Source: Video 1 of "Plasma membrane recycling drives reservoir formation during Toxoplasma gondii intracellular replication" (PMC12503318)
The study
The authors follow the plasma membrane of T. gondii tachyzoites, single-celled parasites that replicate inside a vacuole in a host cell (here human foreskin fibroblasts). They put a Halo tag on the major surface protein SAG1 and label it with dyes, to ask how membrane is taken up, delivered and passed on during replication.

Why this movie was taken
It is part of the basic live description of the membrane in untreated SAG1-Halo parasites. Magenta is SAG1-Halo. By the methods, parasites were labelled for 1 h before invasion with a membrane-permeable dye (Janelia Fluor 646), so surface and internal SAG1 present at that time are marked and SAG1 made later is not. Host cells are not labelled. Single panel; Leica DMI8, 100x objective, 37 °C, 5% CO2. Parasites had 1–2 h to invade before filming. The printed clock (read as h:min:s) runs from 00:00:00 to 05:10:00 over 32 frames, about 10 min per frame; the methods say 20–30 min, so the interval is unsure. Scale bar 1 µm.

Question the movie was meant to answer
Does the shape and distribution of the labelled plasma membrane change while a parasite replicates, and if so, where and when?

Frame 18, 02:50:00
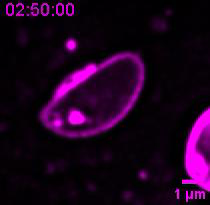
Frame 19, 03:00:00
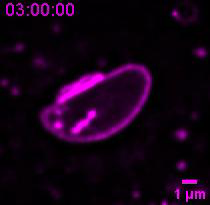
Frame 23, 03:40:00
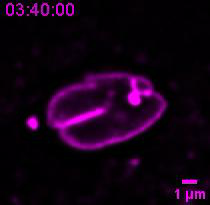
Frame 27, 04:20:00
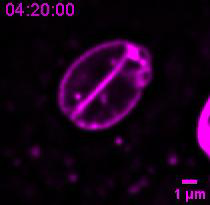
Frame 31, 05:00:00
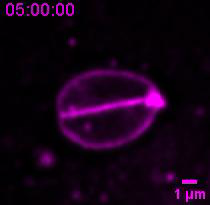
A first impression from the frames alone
The sac remnant and a large internal SAG1 body meet at one site that becomes the basal deposit, so part of the sac may go to the residual body rather than the daughters. Seen: in frame 21 the sac is a slab about 3 µm long with a bead at its broader end, and a large internal SAG1 body has appeared in the broader half. In frame 22 the slab is shorter, mainly because its end nearer the narrow pole has receded, and the body lies just beneath the bead. In frame 23 the body joins the flank there by a stalk beside a small loop. From frame 24 a dense deposit sits at that pole and persists to the end. Inference: the sac may collapse toward the basal pole and be partly retrieved, or left behind, with internal old SAG1. This competes with the simpler idea that the sac only supplies daughter surface. One plane and 10 min steps do not show continuity between sac, bead, body and deposit.

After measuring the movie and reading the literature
Old membrane stores gather at the parasite's base
In one filmed Toxoplasma division, an internal store of old surface protein moved to the base and came to lie against the shrinking outer membrane sac just before a dense deposit formed there, but in a second parasite printed in the paper the deposit formed while a sac remnant sat at the opposite end.

The decisive test is missing: nothing in these data labels sac SAG1 separately from internal SAG1, so whether sac membrane enters the residual body is untested. What follows is one filmed division and one printed series.

Toxoplasma daughters form inside the mother, emerge at her apical end and stay joined at the base by the residual body. An external membrane sac, the authors' plasma membrane reservoir, appears before division and then goes. The first reader proposed that it meets an internal SAG1 body where the basal deposit forms.

The meeting is real in this movie. The sac loses its narrow-pole end between frames 21 and 22, from 0.30-0.67 to 0.41-0.70 of the cell axis, and is gone from the flank by 23. The body probably did not arise in frame 21: one of equal brightness lay in the narrow half in frame 19, left the plane, and reappeared at 0.65-0.74. It closes on the bead from 2.6 to 1.3 µm without a bright link, then shows a bright stalk in a single frame. A deposit holds that end to the last frame.

Other measurements speak against a simple transfer. As the flank slab vanishes (53, 30, 0.2), basal signal stays flat (21, 16, 22), and the lasting rise to about 50 comes only at frame 28, after round loops have folded into the pole. The authors mark those loops as reservoir at 4:00, so a sac share arriving late remains possible, as does folded maternal membrane. Clipping prevents apportioning.

S8C is the most useful comparison. There the internal cluster also moves from the apical to the basal half and a dense basal deposit is present at 10:30, but a reservoir loop is arrowed near the apical end at 10:00 and a loop is still there at 10:30. Body relocation is thus seen in 2 of 2 traceable divisions (a third, S8D, is untraceable), the sac-body meeting in 1 of 2. With 30-60 min steps, and a second reservoir lost from view, S8C shows only that a visible sac at the base is not required.

The paper already says the reservoir can be translocated to the posterior end and become indistinguishable from the residual body, counts SAG1 vesicles there, and prints a control reservoir at the daughters' junction end. Earlier work implies maternal plasma membrane stays at the residual body. The core idea is therefore in the source. The body's relocation and the stalk are undescribed in what I read; their cause is unknown.

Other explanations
A. Sac membrane fuses with or enters the internal body at the stalk and both go to the residual body (first reader's stronger form). For: bright link in frame 23 (222), slab gone in the same 20 min. Against: link in one frame and one plane, none in frame 22 (104); basal excess flat through the meeting; S8C. About 10%.
B. The sac is spent on daughter surface and partition; the meeting is overlap only. For: flank excess 53 to 0.2 while the partition appears as a bright line and basal excess stays flat; the authors favour supply to budding daughters. Against: basal loops, arrowed as PMR at 4:00. About 18% as the whole story, and probably part of the best reading.
C. The deposit is mainly folded maternal basal membrane. For: loops fold down in 24-27, and the lasting rise follows at 28. Against: a compact bright blob is already there in 24-25, at the body's side. About 8% as the whole story.
D. Focus, clipping or roll creates the apparent meeting. For: clipping, defocus in 24 and 28, body out of plane in 20. Against: outline is steady in 21-23 and the deposit persists nine frames. About 2%.

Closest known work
Nearest: PMC12503318 (source, opened): already states PMR translocation to the posterior end and old SAG1 vesicles in the residual body. Left as new: pre-furrow relocation of an internal SAG1 body (2 of 2 traceable) and its one-off meeting with the sac.
PMC4134349 (opened, passages): unsegregated maternal material is sloughed into the residual body; 'in contrast to the plasma membrane', maternal GAP40 does not remain there. Same idea for maternal plasma membrane; fixed SAG1 images, no sac.
PMC6744512 (opened, passages): residual body stores and sorts maternal micronemes via F-actin; other cargo.
PMC10105704 (opened, passages): SAG1-Halo endocytosis, scoring of SAG1 signal in the residual body, mother micropore structures there; no PMR time course.
PMC11377541 (opened, passages): how daughters acquire plasma membrane at the division plane; bears on rival B.

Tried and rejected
A brightness budget of body plus sac against deposit: rejected, as objects are clipped, single-plane and differently focused. My earlier reading that the basal rise directly implies a sac contribution: weakened by the sensitivity check, since the rise is late, depends on where the cut is placed, and body clipping could hide part of it; a cut at 0.75 is uninformative because it excludes much of the body in 21-22. S2 Video as a second case: stops before emergence; its brightest spot goes from 0.31 to 0.57 and back to 0.32 of cell length. S8D: bright material near one end at 6:30-7:00, but polarity and sac path not traceable. Neighbouring vacuole: saturated, not a comparator (movie sheets).

